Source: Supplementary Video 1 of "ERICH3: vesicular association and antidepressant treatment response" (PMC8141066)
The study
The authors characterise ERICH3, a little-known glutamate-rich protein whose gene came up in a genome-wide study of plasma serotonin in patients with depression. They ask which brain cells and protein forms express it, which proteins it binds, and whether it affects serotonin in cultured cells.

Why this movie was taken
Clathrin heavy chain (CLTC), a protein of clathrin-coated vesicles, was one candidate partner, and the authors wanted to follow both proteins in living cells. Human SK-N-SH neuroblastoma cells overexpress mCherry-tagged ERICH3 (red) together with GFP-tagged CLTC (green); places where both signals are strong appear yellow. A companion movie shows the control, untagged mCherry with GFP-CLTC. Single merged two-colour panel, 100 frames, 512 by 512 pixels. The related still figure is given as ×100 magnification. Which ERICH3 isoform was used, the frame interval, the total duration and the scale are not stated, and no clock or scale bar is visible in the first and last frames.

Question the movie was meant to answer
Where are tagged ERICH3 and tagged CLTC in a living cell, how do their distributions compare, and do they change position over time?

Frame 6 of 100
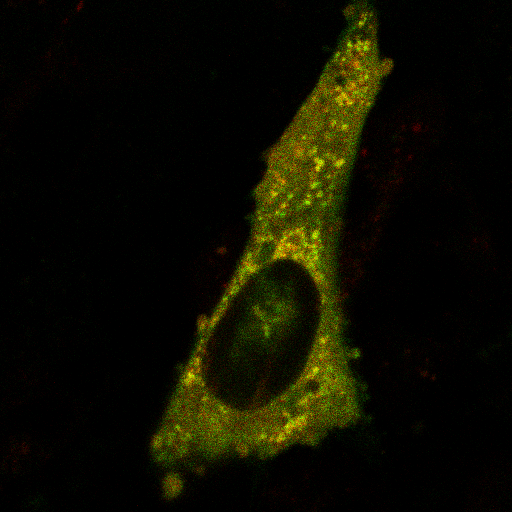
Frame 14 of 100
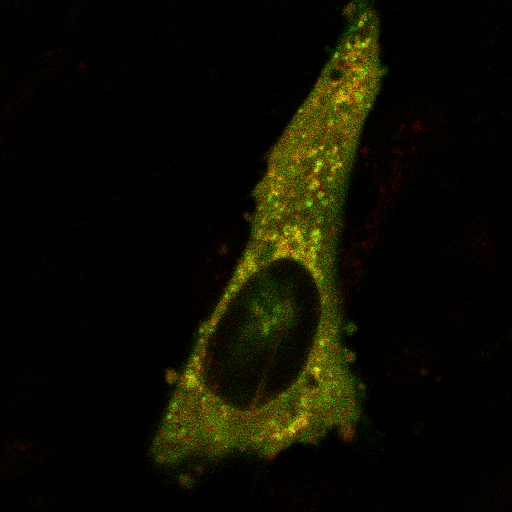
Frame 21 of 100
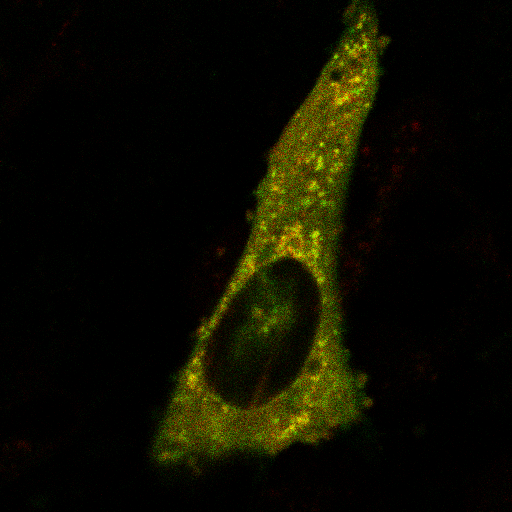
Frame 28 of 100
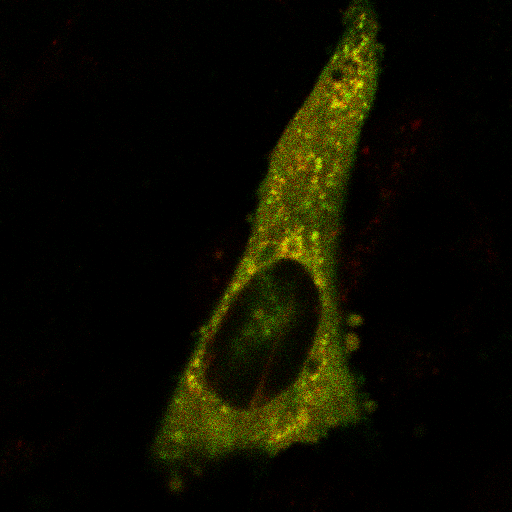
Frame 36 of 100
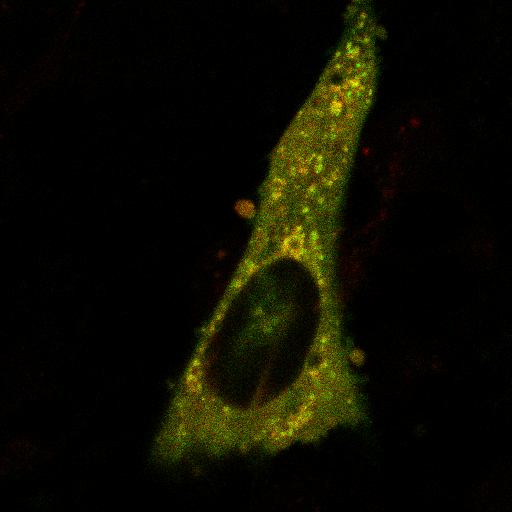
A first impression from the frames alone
A straight ERICH3-weighted streak over or under the nucleus becomes clearer and longer. Seen: a thin, straight, mCherry-ERICH3-weighted line is faint at first, sharp by the middle of the movie, and reaches most of the way across the nucleus by frames 97-100. It keeps its angle and base. The nearby CLTC-weighted branched line has a different shape and blurs late. Known: ERICH3 has been linked to primary cilia in other work, so a microtubule-based structure deserves testing. A nuclear groove filled with cytoplasm would also look linear. Inference: ERICH3 may decorate a microtubule bundle, cilium or filament bundle, or simply fill a groove that focus drift brings into view. Its base lies away from the juxtanuclear cluster, where a centrosome might be expected, which weakens the cilium idea.

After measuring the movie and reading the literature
Line across the nucleus: probably a cytoplasm-filled groove
In the one cell filmed, a straight, somewhat red-rich line across the nucleus is real and gets brighter, but both tagged proteins are in it and it opens into the cytoplasm at its base, so it is more likely a groove in the nucleus filled with cytoplasm than a growing ERICH3 fibre, although no test here can settle that.

This rests on one line in one cell, and the tests that would identify it (z-stack, envelope and tubulin labels, drug treatment) cannot be run on the film.

The line is real. It starts at the lower edge of a nucleus that otherwise excludes both tagged proteins, and near its base it stands above both flanks in 100 of 100 frames in red and 95 of 100 in green. Its red contrast climbs from 9 to 32 grey levels while the cytoplasm dims. The first reader was right that it favours ERICH3: red/green is about 1.5, against about 1 in cytoplasm, and the channels register within 0.3 pixel.

Two points need correcting. Clathrin is in the line too. And growth is not established. Red is an unbroken ridge only in the last ten frames, as the reader saw, but the outer segments are already ridges in ten of ten time bins, and the gap lies beneath a fading branched glow. Brightening and unmasking fit better than a moving tip, although early outer ridges may include the edge of that glow, and detectable length does rise.

The best reading, at about 72%, is a groove or tube of cytoplasm in the nuclear surface. The line opens as a wedge into the cytoplasm, fades away from it, and has no red-rich continuation below the nucleus. Why it brightens is untested. Slow focus change is plausible, but the lag test failed, detrended correlations were weak, and nuclear edges move only 1-5 pixels. I withdraw the vacuole and nuclear-area arguments of my first version.

The red bias is the main unexplained point. The left rim shares part of it (1.3-1.4), but the top and right rims and right-edge blebs do not. A decorated bundle thus remains possible; the paper's pull-down list includes vimentin and tubulin, unvalidated there. A cilium is unlikely.

The control is one different cell with no green line, and free mCherry fills its nucleus, so it cannot test the red channel. The text never mentions the line. Figure 3c prints the same cell with a faint, unmarked red line. The S5 and S6 images could not be opened.

The nearest paper I opened, PMC9243388, reviews cytoplasm-filled folds and horizontal invaginations; PMC6335264 shows folds crossing whole nuclei. What remains is one more probable example, seen with two tags.

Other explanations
1. ERICH3-decorated cytoskeletal bundle, alone or in a groove: about 17%. For: straight; R/G excess survives registration test; the paper's pull-down table lists vimentin (3.2e4 and 4.0e5) and tubulin alpha-1C (1.0e5 and 3.2e5), which I read as control and ERICH3 columns; neither was validated there. Against: clathrin is in the line, wedge base, no red-rich continuation (a faint bundle could be swamped by thick cytoplasm), no other fibres seen. An undecorated bundle pressing in the groove fits the main explanation.
2. Primary cilium: about 3%. For: GFP-ERICH3 marks whole cilia (PMC6848114). Against: clathrin content, wedge base, line spanning most of a nucleus; no scale, so length in micrometres is untested.
3. Fibre that truly lengthens: about 4%. For: detectable length increases. Against: distal red ridges in 10 of 10 bins.
4. Pure artefact (registration, crosstalk, display): about 4%. Registered within 0.3 px, oblique, in 100 of 100 red frames; crosstalk cannot be excluded from merged 8-bit data but would not create a line.

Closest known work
Nearest: PMC9243388 (opened by passages), review of nuclear folds and tubular invaginations with cytoplasmic cores, including horizontal ones containing actin. Same: linear cytoplasm-filled structure across the nucleus. Differs: no ERICH3 or clathrin. New here: only that both tags appear in one such line, with a red bias.
PMC6335264 (opened by passages): lamina folds with microtubules, some traversing the nucleus, in tau-mutant neurons. Same geometry; other context and marker.
PMC10076026 (opened by passages): nuclear wrinkles and invaginations controlled by actomyosin and microtubules in stem cells.
PMC6848114 (opened by passages): ERICH3 along cilia; membrane, microtubule or cytosol association undetermined.
Searches for ERICH3 filaments and SK-N-SH grooves found nothing closer.

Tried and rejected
- WITHDRAWN: my first report said a dark vacuole became shallower. That window included the nucleus. Checked directly, the vacuole is displaced by about 25-30 px and looks darker later. Its movement is real displacement and is not a clean focus test.
- WITHDRAWN as evidence: nuclear area fall in a check (inflated by the line and rim; edges move only 1-5 px). Green area leaked outside the nucleus.
- Lag test for colour-dependent focus offset: negative.
- Detrended focus correlations: near zero or weak.
- Contrast of the upper segment with fixed flanks showed no clear rise (rho 0.32), because the glow confounds it; the strict ridge test replaced it.
- Ray-based edge test failed on the left and hit the line.
- Bleb colours mix with red puncta of neighbours and vary with side.
- Control-movie registration unstable because channels differ.
- The first reader's untagged-mCherry test would be uninformative: mCherry enters the nucleus.

